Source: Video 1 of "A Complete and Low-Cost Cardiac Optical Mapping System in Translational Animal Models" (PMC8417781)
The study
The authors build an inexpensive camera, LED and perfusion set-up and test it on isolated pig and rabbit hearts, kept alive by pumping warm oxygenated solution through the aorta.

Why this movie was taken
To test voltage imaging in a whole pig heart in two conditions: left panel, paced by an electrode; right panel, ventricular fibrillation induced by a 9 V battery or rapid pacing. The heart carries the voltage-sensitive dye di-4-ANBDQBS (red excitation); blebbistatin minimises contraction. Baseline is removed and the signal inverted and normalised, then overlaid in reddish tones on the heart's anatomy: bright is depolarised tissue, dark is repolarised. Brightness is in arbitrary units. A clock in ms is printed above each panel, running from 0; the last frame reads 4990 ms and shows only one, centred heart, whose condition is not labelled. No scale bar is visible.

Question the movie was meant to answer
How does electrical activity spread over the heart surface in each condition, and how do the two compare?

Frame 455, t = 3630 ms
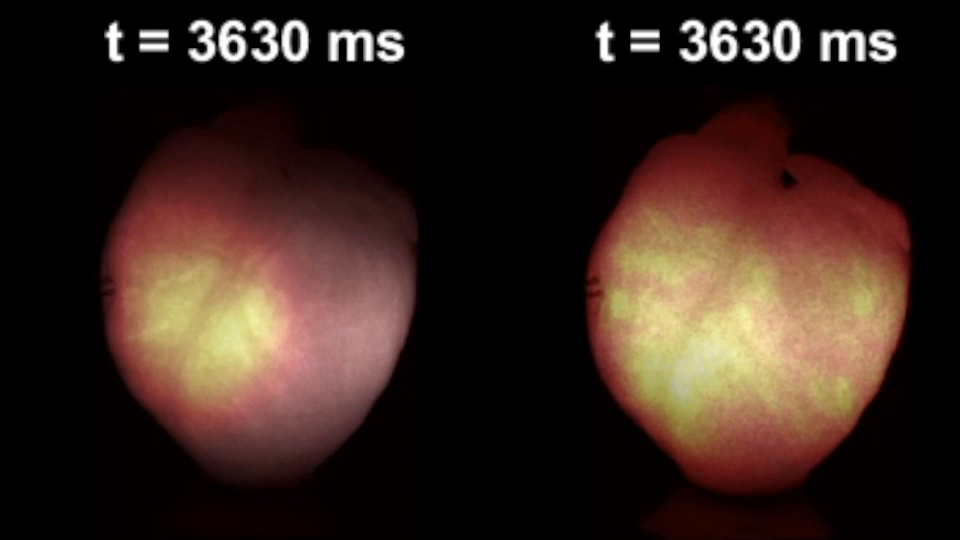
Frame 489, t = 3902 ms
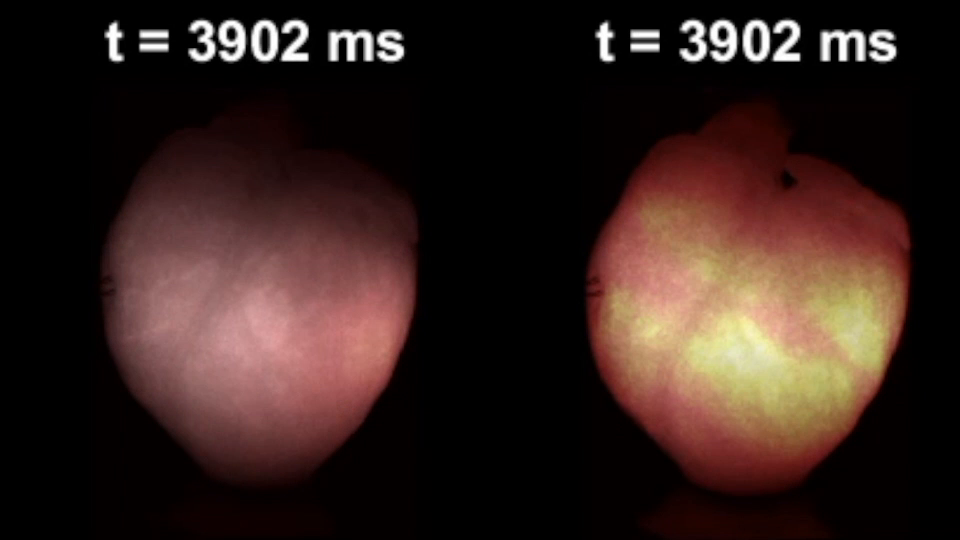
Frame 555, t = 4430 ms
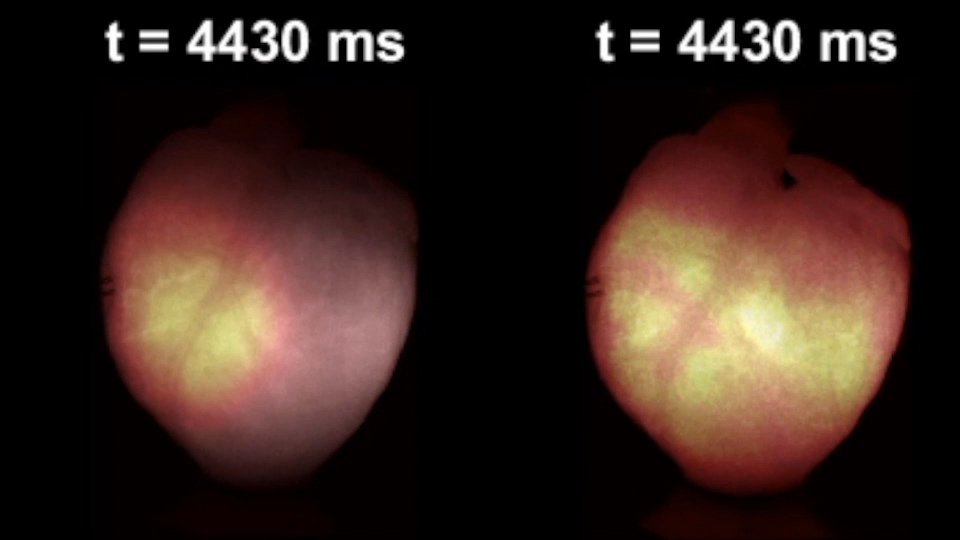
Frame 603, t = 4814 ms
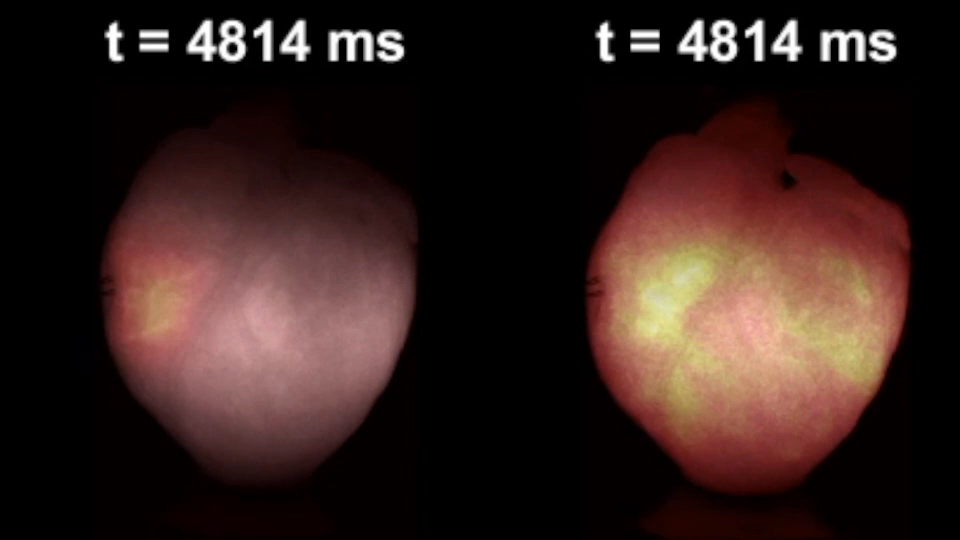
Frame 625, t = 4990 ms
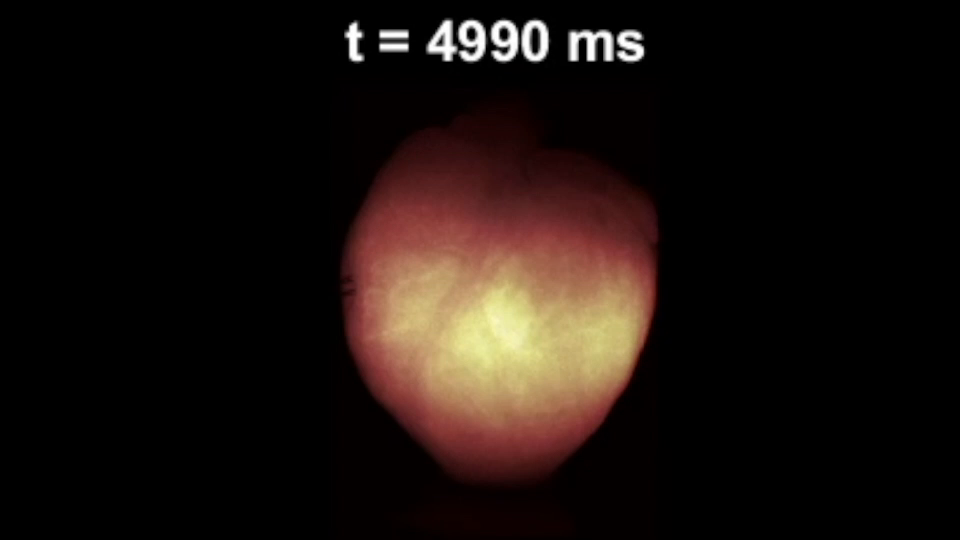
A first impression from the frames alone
Paced activation crosses the visible surface faster than ordinary cell-to-cell conduction easily explains. At 4814 ms only a patch beside the electrode is depolarised. At 4846 ms the front has covered nearly all but the far margin, and that margin joins by 4862 ms. The first two cardiac cycles look similar. Ventricular epicardium usually conducts at somewhat below 1 m/s. A pig heart several centimetres wide would need more time than this, although no scale bar is shown. Known features of pig hearts offer a reason: Purkinje fibres penetrate deep into the wall and could carry excitation ahead and re-emerge at several depths. A front rising obliquely from depth would also appear to travel too fast. This is an inference because size is unknown.

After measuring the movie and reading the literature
Paced pig heart activates unusually fast across its surface
In one paced pig heart the electrical wave crossed about 6 cm of visible surface in roughly 47 thousandths of a second on every measurable beat, about twice the speed published for pig heart muscle; why it is so fast was not tested.

Nothing here tests why the wave is fast: there is no depth recording, ablation or fibre map. What can be tested is whether it is fast, and it is, in 12 of 12 measurable beats of one pig heart.

The sequence is as the first reader said: rest at 4798 ms, a patch beside the electrode at 4814, nearly everything by 4846, all by 4862.

The missing scale is in the source paper. Figure 3A appears to show the same heart with a 2 cm bar, making it about 7.2 cm wide, or 43.6 movie pixels per cm. The clock is sound: beats are 401 ms apart against the stated 400.

Decoded frames are 16 ms apart, but slip between pacing and frame rate lets 13 beats be merged at about 1.2 ms steps. This exposed a trap: the display brightens everywhere when the bright centre depolarises, giving a false early foot over the left ventricle. Colour ratios remove it.

The wave then covers 5.92 cm in 46.6 +/- 2.6 ms, 1.27 m/s; a second threshold gives 1.50. Local medians are 1.1-1.3 m/s. Opened pig studies report 0.65 m/s along and 0.27 across fibres, and 0.54-0.59 in sinus rhythm. The same pipeline on two rabbit movies gives about 0.35 and 0.5 m/s, so it does not make everything fast. Those controls have weaker scale or clock information and different pacing.

A front led from deeper layers and meeting the surface at an angle would look fast and smooth. Similar slopes in four of five directions, and faster spread at the far margin, fit this. Other measurements do not. No island appears ahead of the front. Speed is already high beside the electrode, whereas a deep route should take time to reach. The fifth direction is faster, and the second threshold varies more by direction. I put a deep-led front at 0.5 and Purkinje assistance at 0.3. Unusually fast muscle is the main rival.

The paper reports no pig activation or velocity map. The nearest opened paper is PMC6553519; what is new is a whole-heart crossing at about twice its speed, in one animal. Whole-heart pig maps elsewhere (PMC6399141) may show the same. Mapping the authors' 500 fps raw data, then plunge electrodes, would decide.

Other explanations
1. This heart's muscle simply conducts near or above 1 m/s at 36-37 C. FOR: smooth front, high speed from the start. AGAINST: both opened pig studies give about 0.55-0.65 m/s, though they differ in preparation, rate and rhythm; one wall there reached 0.83. Probability 0.28.

2. Scale error (wrong bar, or Fig. 3A a different heart). FOR: match is by eye. AGAINST: landmarks agree; 0.65 m/s would need a heart under 4 cm wide, implausible for a 30 kg pig; electrode-prong spacing agrees roughly. Probability 0.08.

3. Display or threshold artefact. FOR: a heart-wide gain step exists and the two thresholds differ (1.27 and 1.50 m/s). AGAINST: fast in both gain-free ratios; rabbits measured alike are slow, though their displays differ. Probability 0.07.

4. Clock error: 401 ms measured, 400 stated. Probability 0.01.

5. Deep optical averaging alone: signals can average up to 4 mm (PMC6399141). It blends depths, but needs a leading deep front to raise the speed. Probability as sole cause 0.06.

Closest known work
NEAREST: PMC6553519 (passages opened). Optical mapping of pig LV wedges; control longitudinal 65 +/- 7 and transverse 27 +/- 3 cm/s (n=4). Same species and method; differs in wedge, LV only, 1 Hz, speed taken near the stimulus. What is left as new: a whole-heart crossing, RV to LV, at about twice that speed, in one heart.

PMC10488835 (passages opened): catheter maps, four pigs, sinus rhythm; LV 0.59, RV 0.54, RV posterior 0.83 m/s.

PMC6399141 (passages opened; figures not viewed): RV-paced Langendorff pig hearts with optical activation maps. Closest set-up, so a similar fast crossing may already be plotted there; no velocity in the passages read.

PMC5327492 (passages opened): same group's earlier pig system; no velocity found in those passages.

PMC12433980, PMC6010581 (search openings only): retrograde Purkinje activation in a model; Purkinje-muscle junctions in sheep.

That pig Purkinje fibres run deep into the wall and that waves can surface obliquely is general knowledge recalled here; I opened no paper testing it for this situation.

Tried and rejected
Raw green timing: rejected for the gain step. The apparent early foot over the LV looked like deep activation but coincides with brightening of already-active RV, so it is display scaling. Colour-distance timing implied 2-3 m/s over the LV; rejected for the same reason. Islands ahead of the front: none by R/B; G/B shows only a flat plateau at the origin, which cannot resolve early timing there. The bright centre is saturated in R/B and was masked in a check, so mid-heart speed there is less certain.

Control caveats: rabbit voltage beats were 237 ms apart on its clock, against 250 or 350 ms stated in Fig. 3B, so that clock may be about 5% off or the recording differs. The calcium movie has no matched scale bar and borrowed the voltage scale. Rabbits were paced faster than the pig, which may slow conduction somewhat.

